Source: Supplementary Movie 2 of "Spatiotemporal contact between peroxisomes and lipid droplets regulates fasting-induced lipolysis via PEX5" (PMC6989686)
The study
The authors use C. elegans, cultured mouse adipocytes and mice to ask whether peroxisomes and lipid droplets come into contact, and whether this matters for the breakdown of stored fat during fasting.

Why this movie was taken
It is live imaging of differentiated 3T3-L1 adipocytes treated with forskolin, a drug that activates protein kinase A and is used here to imitate a fasting signal. The cells express mCherry-PTS1, a peroxisome marker (red). This file shows the red channel only, in a single panel. Lipid droplets are not shown in this channel; companion movies show them with BODIPY (green), alone and merged with red. Cells were kept at 37 °C on an OMX microscope. The description gives "after FSK treatment (2 h)", but does not make clear whether 2 h is the length of filming or of treatment beforehand. The frame interval is not given and no clock is printed. There are 33 frames. Scale bar 40 µm.

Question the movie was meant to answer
Where are peroxisomes in the adipocyte, and does their position change over time with forskolin?

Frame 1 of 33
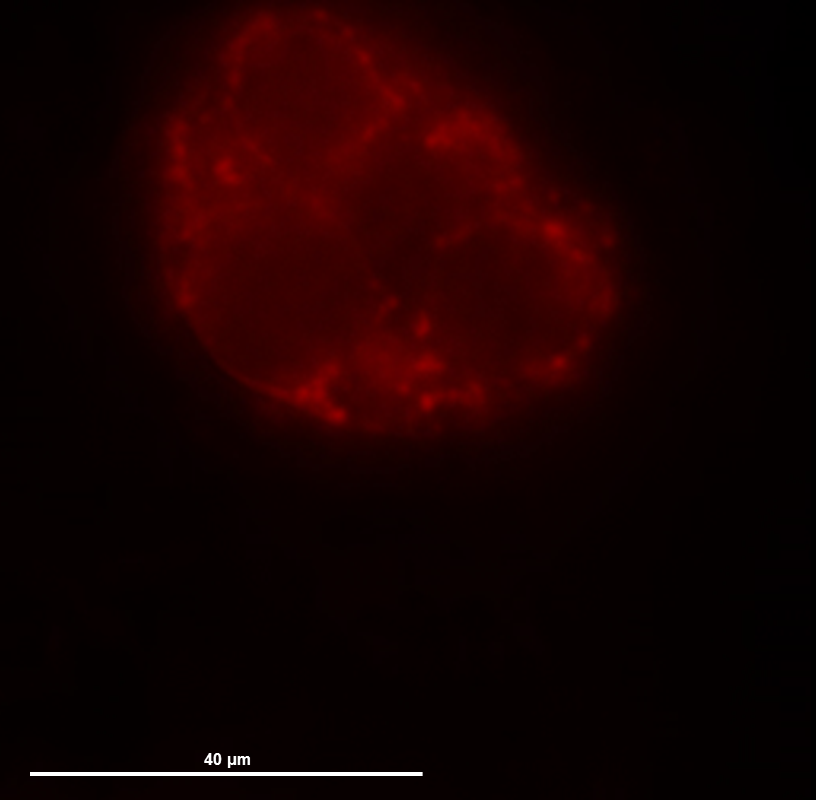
This differentiated 3T3-L1 adipocyte stores triglyceride in lipid droplets, which squeeze its cytoplasm into thin sheets and wedges. Its peroxisomes, which oxidise very-long-chain fatty acids and handle hydrogen peroxide, have to sit in that remaining space. The mCherry-PTS1 marker carries a targeting signal that PEX5 recognises and delivers into the peroxisome matrix, so bright puncta report import-competent peroxisomes.

In fasting, catecholamines raise cAMP. Forskolin bypasses the receptor by activating adenylyl cyclase, so PKA phosphorylates perilipin and hormone-sensitive lipase and frees CGI-58 to activate ATGL (PMC4274058 for CGI-58). The movie asks whether peroxisomes move as this signal acts, perhaps along microtubules and toward droplets.

Here peroxisomes line the cell edge and the borders of several large, marker-poor territories, and they gather in the wedges between them. The companion BODIPY movie of the same frames shows that three are lipid droplets: about 13 µm across for the upper one, 18 µm for the lower left and 15 µm for the lower right. The dark area in the middle of the cell, between the upper and right-hand droplets, holds little BODIPY, so it is probably the nucleus. Many bright patches are larger than a single peroxisome, so they are probably clusters blurred together. The faint haze may be unimported marker or out-of-focus light. Peroxisomes already lie beside the droplets, but this may not be an unstimulated baseline, and proximity at this resolution does not prove contact.

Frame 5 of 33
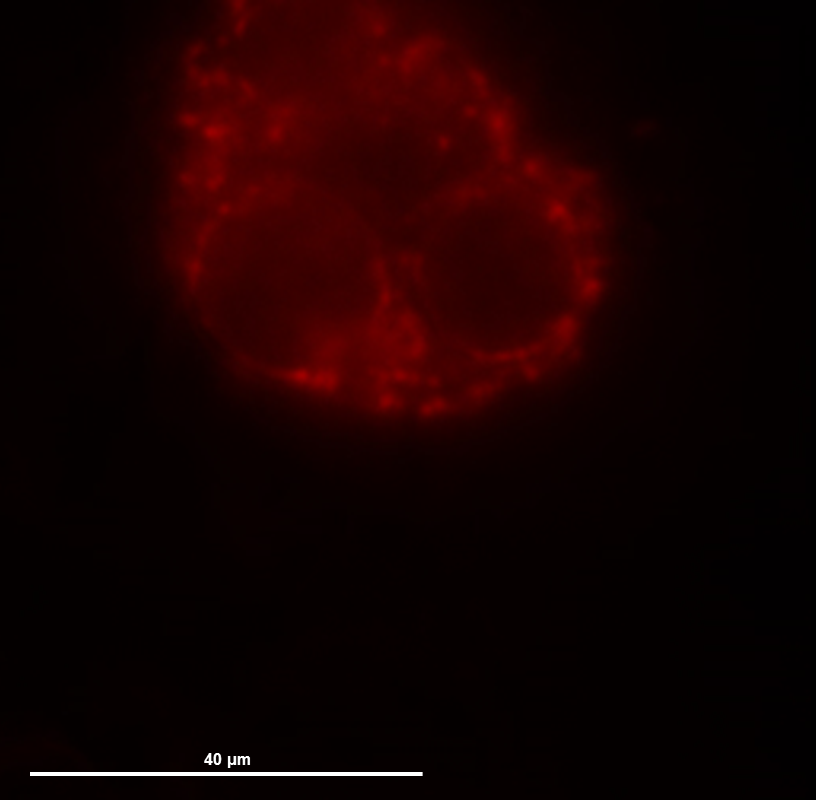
The peroxisomes keep rearranging in the cytoplasm around the droplets, without any net move toward one place. Puncta in the wedge between the two lower droplets and along the cell edge change neighbours from frame to frame, too much to follow individually. In other mammalian cells most peroxisomes make short oscillating movements, which depend partly on tethering to the endoplasmic reticulum, while long runs need microtubules (PMC7966214); both are plausible here.

The droplets themselves also move. In the companion BODIPY movie the gap between the two lower ones narrows from about 6.4 to 5 µm, mostly within one frame, so part of the rearrangement is cytoplasm being displaced.

By now mCherry-PTS1 traces more of the right-hand droplet's rim, including a thin arc along its lower border that first appeared two frames earlier. The arc could be peroxisomes pressed against the droplet surface, or a thin film of cytosol holding unimported marker. The droplet's BODIPY edge sharpens over the same frames as the cell shifts, so a change of focal plane could reveal this rim without recruitment. Both lower droplets keep their diameters to within a few per cent, so lipolysis is not visible here.

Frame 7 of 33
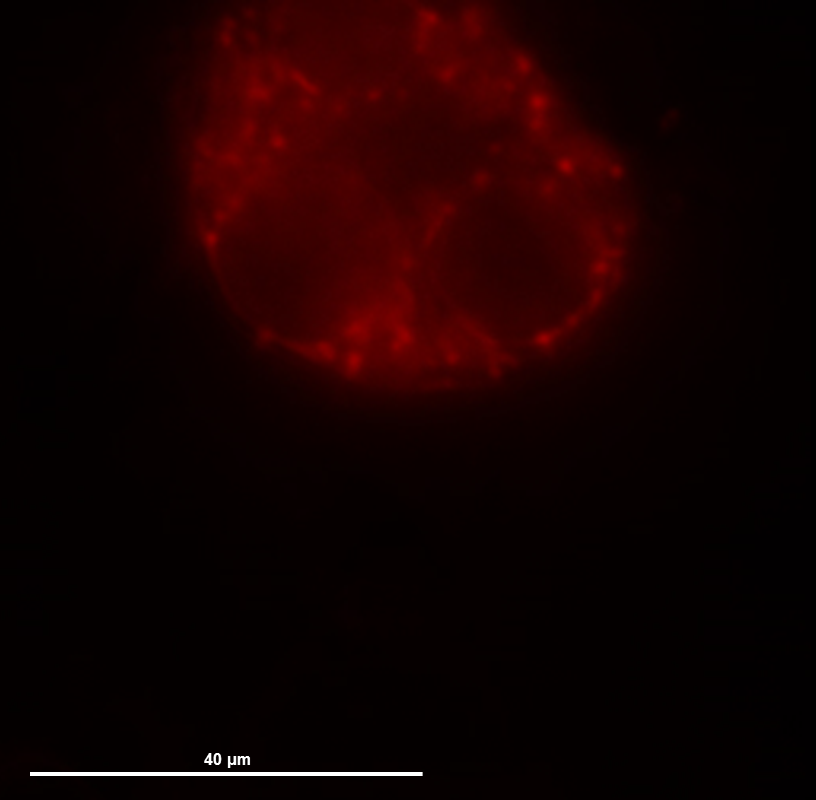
The peroxisomes keep redistributing along the borders of the presumed droplets, and individual placements do not last. The arc under the right-hand territory shortens and is then replaced by separate puncta strung along its lower right rim, while short streaks now lie along its upper left and lower left borders. A bright streak on the left territory's inner border comes and goes within this interval. The beaded rim favours peroxisomes in the narrow layer of cytoplasm over a film of unimported marker, though it does not show that the earlier arc was the same peroxisomes.

The streaks could be elongated peroxisomes, which mammalian cells form before fission, or rows of round ones, or puncta moving during exposure. Cytoplasmic jostling and microtubule transport could both cause this turnover, but the cell also drifts again and more haze covers the left territory's lower part, so a focus change probably contributes. The peroxisomes show no net accumulation at the rims, and the right-hand territory does not shrink.

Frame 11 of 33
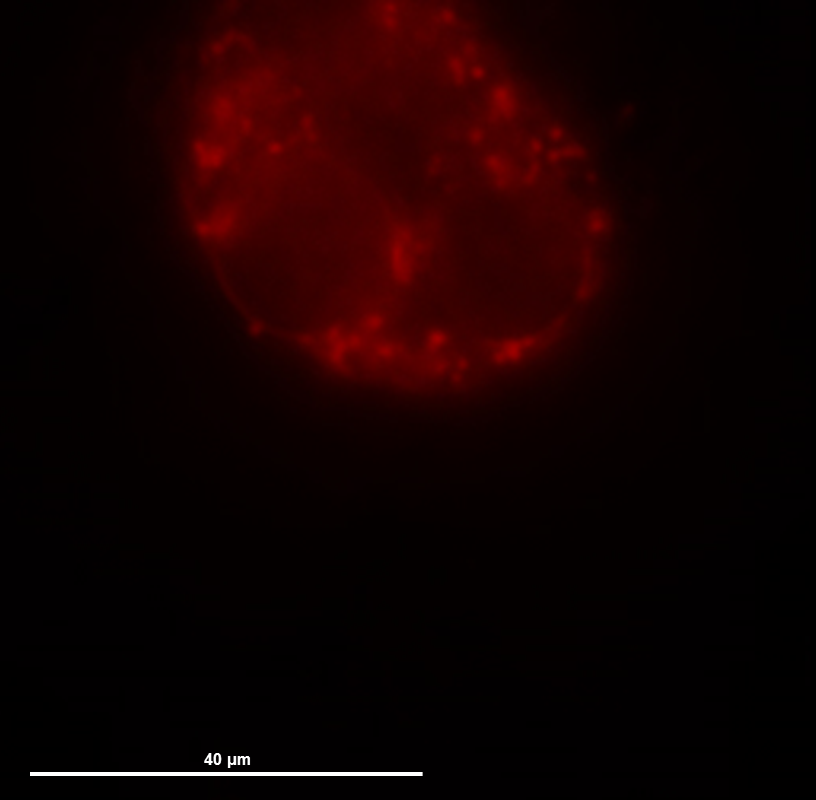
Peroxisomes gather in the narrow cytoplasm between the two lower droplets, the clearest local change so far. Two streaks first lie along the facing borders, then merge into a clump and finally a patch about 6 µm long. The mCherry-PTS1 signal in this gap climbs steadily, from about 1.2 to 1.4 times the cell average. A patch this large is probably several peroxisomes confined between two droplets. In the companion BODIPY movie the gap itself narrows over these frames, from about 4.8 to 4.0 µm, so the approaching droplets probably help to pack them. Narrowing alone need not raise their number, so microtubule delivery or cytoplasmic flow may add to it, and a focus shift could exaggerate the gain.

On the right-hand droplet's outer rim, the puncta give way to rods, then to long, smooth, partly paired lines, before these fade and a cluster remains low on the rim. Elongated peroxisomes or rows of them fit this, but the smoothness weakens my earlier case against a film of unimported marker. Short curved rows also appear, one near the lower cell edge and others toward the upper right; BODIPY resolves no small droplet inside them.

The gathering is local: peroxisomes remain abundant at the cell edge, and neither lower droplet clearly shrinks.

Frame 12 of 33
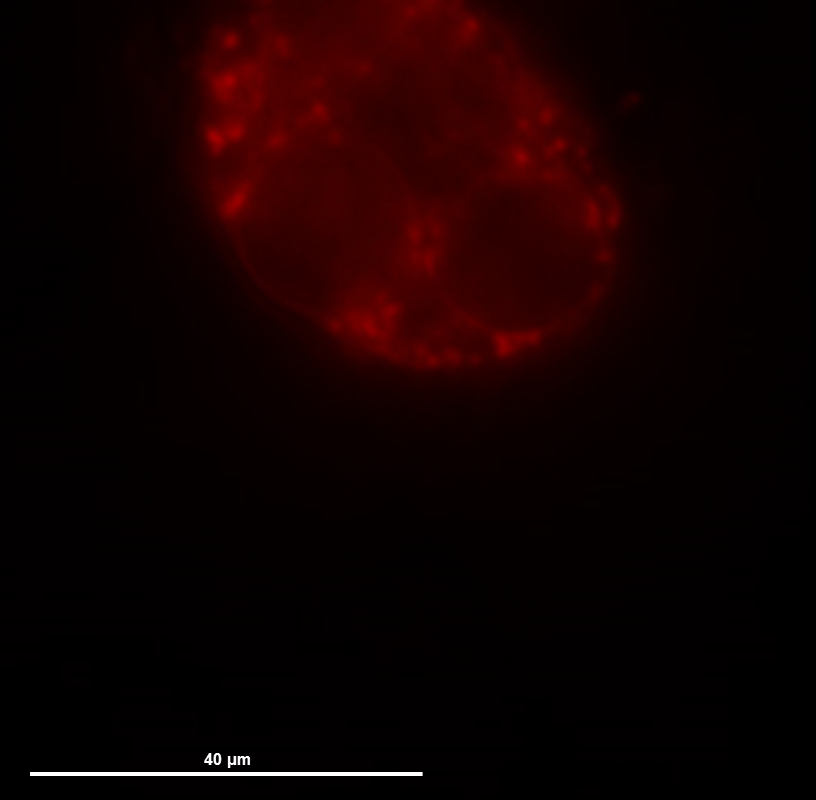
The peroxisome gathering between the two lower droplets begins to disperse. The patch there resolves into about four smaller puncta, arranged roughly in two short columns along the facing borders, and the marker signal in the gap starts to fall. This supports the view that it was several peroxisomes packed together, and it weakens any reading of stable tethering there. The peroxisomes may have loosened through cytoplasmic jostling or short microtubule runs. The droplets do not make room for them: in the companion BODIPY movie the left one shifts about 3 µm and the right one about 1.6 µm, and the gap narrows slightly, to about 3.6 µm. A new focal plane could also have separated the puncta.

The cluster low on the right-hand rim remains while its neighbours rearrange, and several puncta now bead the outer rim. Between such clusters, both lower droplets are bordered by a faint, smooth line, and the left one has lost the punctum that sat on it. That fits a thin cytosolic film holding unimported marker, with peroxisomes lodged where the cytoplasm is thicker. Neither droplet visibly shrinks.

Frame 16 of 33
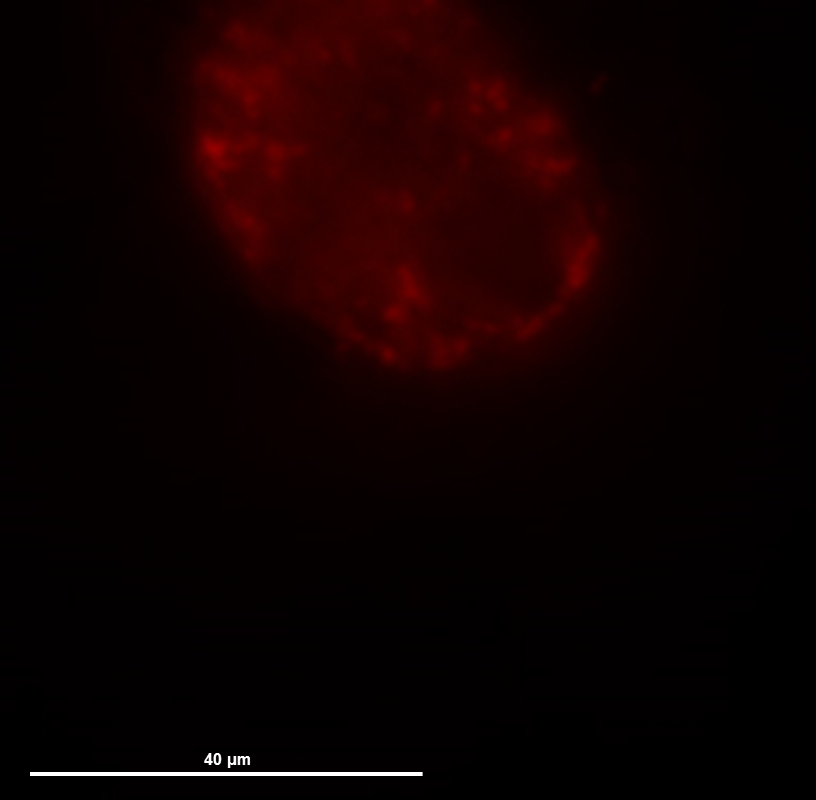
Peroxisomes leave the narrow strip between the two lower droplets as the droplets close on each other. The four puncta there become a single curved row on the right-hand border, blur, and are replaced by a clump lower in the wedge, while the mCherry-PTS1 signal in the strip falls back to the cell average. The companion BODIPY movie shows the gap narrowing from about 3.6 to 1.8 µm, so the peroxisomes were probably squeezed toward the wider wedge. The left droplet's edge also blurs in BODIPY, however, as in the peroxisome channel, so it is moving out of focus and part of the loss may be optical.

On the outer rim of the right-hand droplet, the stretch that carried only a faint line now holds a broad patch, then a band about 6 µm long with rods and puncta below it, and this lasts over the final two or three frames. Peroxisomes higher on the rim may have slid along the thin cytoplasmic layer, by cytoplasmic flow or on microtubules, but none can be followed. The band is probably several peroxisomes side by side, or elongated ones.

One rim position empties as another fills, which looks more like redistribution than general recruitment. The right-hand droplet stays about 15 µm across, giving no visible sign of lipolysis.

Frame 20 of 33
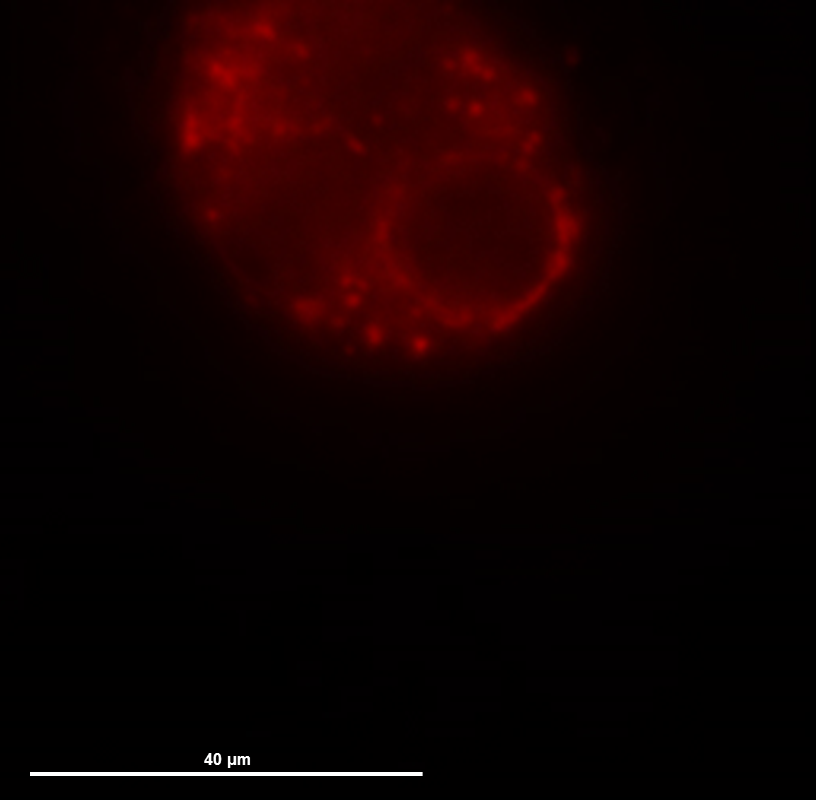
Peroxisomes now border the right-hand droplet almost all the way round, with the longest-lasting occupancy low on its outer rim. The band there breaks into beads, then rejoins as an arc; a second row fills the lower border beside it. Peroxisomes probably remain confined in this thin cytoplasmic layer while exchanging neighbours, and tethering to the droplet surface could also hold them. The whole cell sharpens as it drifts, however, so much of the fuller ring may be focus rather than recruitment.

The strip between the two lower droplets fills again as they part: the gap widens from about 1.8 to 2.8 µm in the companion BODIPY movie, and a narrow line of marker about 6 µm long forms there before giving way to a broader patch on the right-hand border. In the wedge, a rod is replaced by separate puncta, consistent with a row loosening, although fission of an elongated peroxisome cannot be excluded. Two puncta near the lower cell edge keep roughly the same spacing over four frames, so some peroxisomes are nearly stationary. The right-hand droplet is about 15 µm across in BODIPY, and the peroxisome ring around it about 17 µm, with no clear shrinkage.

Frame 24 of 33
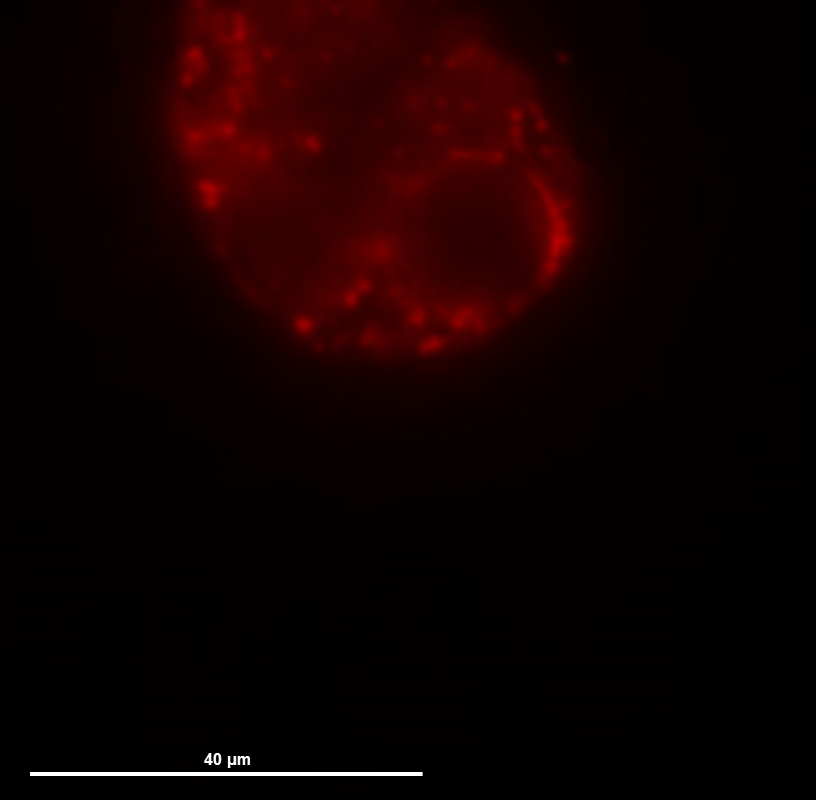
Peroxisomes turn over at the right-hand droplet's rim, and the near-complete ring does not last. Those on its inner side first gather into a beaded row, then disappear from that stretch within one frame, leaving a blurred clump lower in the wedge. On the outer rim the band becomes strongest higher up, while its low stretch fades. My earlier view of that stretch as the longest-lasting site therefore supports confinement more than firm tethering. On the upper border, two puncta give way to a line about 5 µm long, probably a row or an elongated peroxisome.

By contrast, a bright focus near the lower cell edge stays within about 1–2 µm throughout, briefly looking double, perhaps two neighbours or the start of fission. Some peroxisomes are thus held locally while others exchange.

The droplets are still drifting together, the gap between the two lower ones falling from about 2.8 to 2.2 µm in the companion BODIPY movie, which may help to displace peroxisomes from the inner border. The right-hand droplet itself stays close to 15 µm across, so the opening of the ring does not come from a droplet shrinking away from it.

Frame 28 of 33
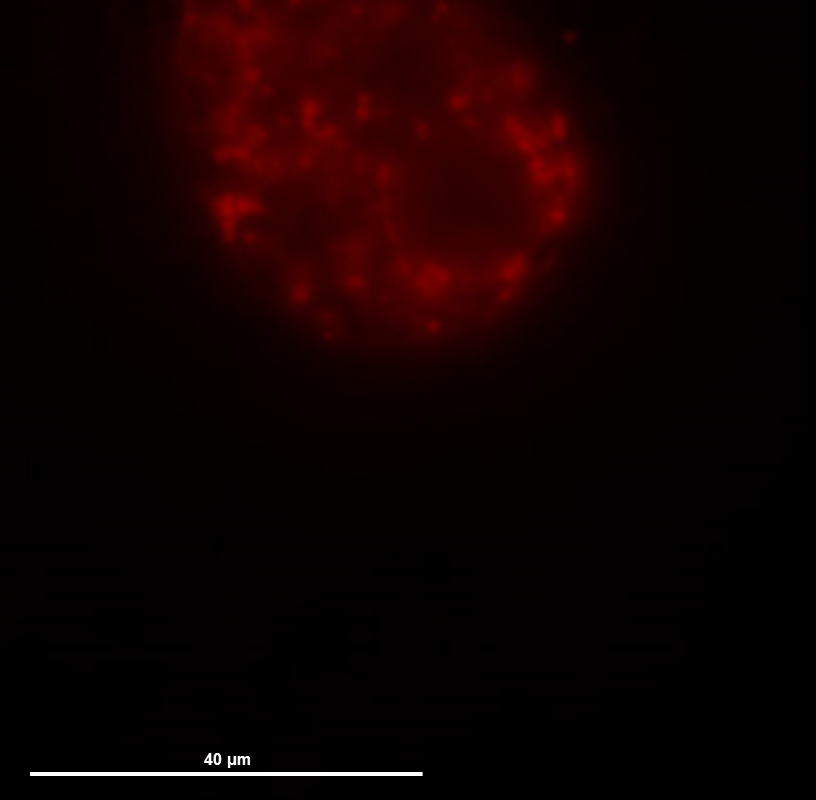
The right-hand droplet rides up over its neighbour, and the peroxisomes around both rearrange. In the companion BODIPY movie their centres come to about 15 µm apart, less than the sum of their starting radii, while the left droplet's in-focus disc shrinks and dims. The two therefore probably now lie at different heights, as if the cell contents had turned.

On the right-hand droplet's outer rim the tight line of marker first thickens, then separates into clusters, and ends as a broader, staggered field of puncta and short rods. This supports several peroxisomes packed side by side there, rather than one long organelle or a film of unimported marker alone. On the inner border they reappear, bead into an arc, then thin to a few puncta above a faint line, so occupancy turns over there again.

Near the lower cell edge, the formerly steady focus spreads into two or three puncta, becomes compact again, then dims to a faint punctum; fission cannot be told from neighbours separating, nor loss from defocus.

Puncta also appear where the upper part of the left droplet had been, in the last two frames. As that droplet leaves focus, this is probably cytoplasm above or beside it coming into view rather than peroxisomes arriving. The right-hand droplet, about 14.5 µm across, changes too little and too abruptly with this movement to show lipolysis.

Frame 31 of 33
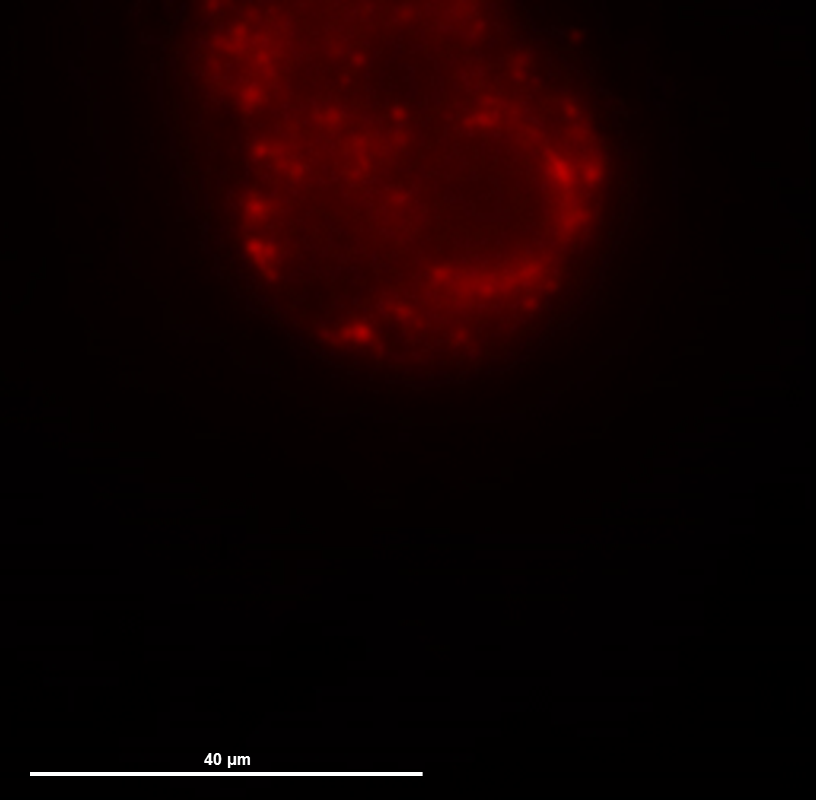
Peroxisomes line up along the lower border of the right-hand droplet, in the clearest stepwise change of this interval. A rounded clump and a separate cluster farther along give way to a line about 5 µm long. A bead then appears at its end, and the gap to the cluster fills, leaving a lumpy arc about 11 µm long. This is probably several peroxisomes packed in the thin cytoplasmic layer, perhaps through sliding or microtubule transport, although focus could reveal ones already there.

On the inner border, the row breaks up and leaves a single punctum in haze, so filling is again local. Peroxisomes stay on the outer rim, now as an inner band with puncta outside it, where not all can be touching the droplet. The cluster at the left cell edge stretches into a column, then splits into two groups, consistent with neighbours separating.

Puncta persist along the upper side of the left droplet, so they are not a momentary flicker; in the companion BODIPY movie they lie mostly just outside its blurred, in-focus outline, in the cytoplasm between the left droplet and the rest of the cell. The right-hand droplet, still about 14.5 µm across, shows no clear shrinkage.

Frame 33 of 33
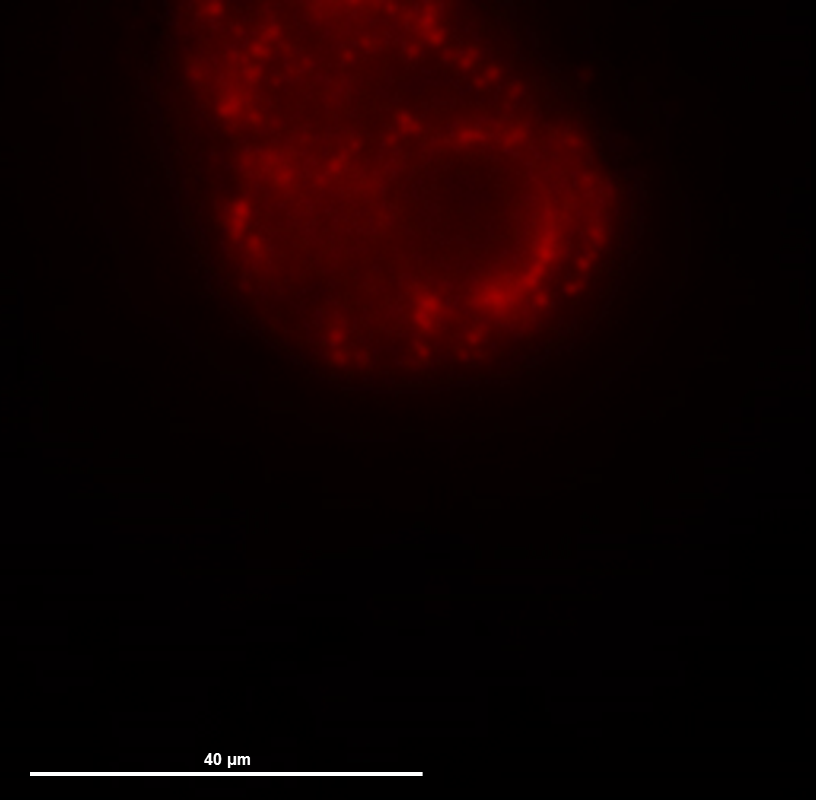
Peroxisomes along the right-hand droplet regroup once more, so the long lower arc was temporary. It first smooths into a nearly continuous line, then opens at its inner end, leaving a lumpy clump in the wedge and a band in the lower outer quadrant. The upper outer rim, which briefly carried a line, fades as that quadrant fills. Sliding within the thin cytoplasm could explain this, but the drifting cell and changing focus could too.

Peroxisomes at the cell edge form a separate beaded row about 4 µm outside the inner band, too far to touch that droplet, and BODIPY resolves no other droplet between them. At the lower edge, the cluster spreads into a row, then short columns, consistent with neighbours separating.

Overall, peroxisomes stay around the droplets and at the cell edge while individual positions turn over. Puncta are about one and a half times denser within 2 µm of the right-hand droplet than their share of the area predicts, from the early frames on, and this enrichment shows no steady rise. That droplet's diameter ends about 5% smaller, too little to separate lipolysis from tilting and focus. Without an untreated comparison or finer resolution, the movie cannot show contact or attribute the movement to forskolin.

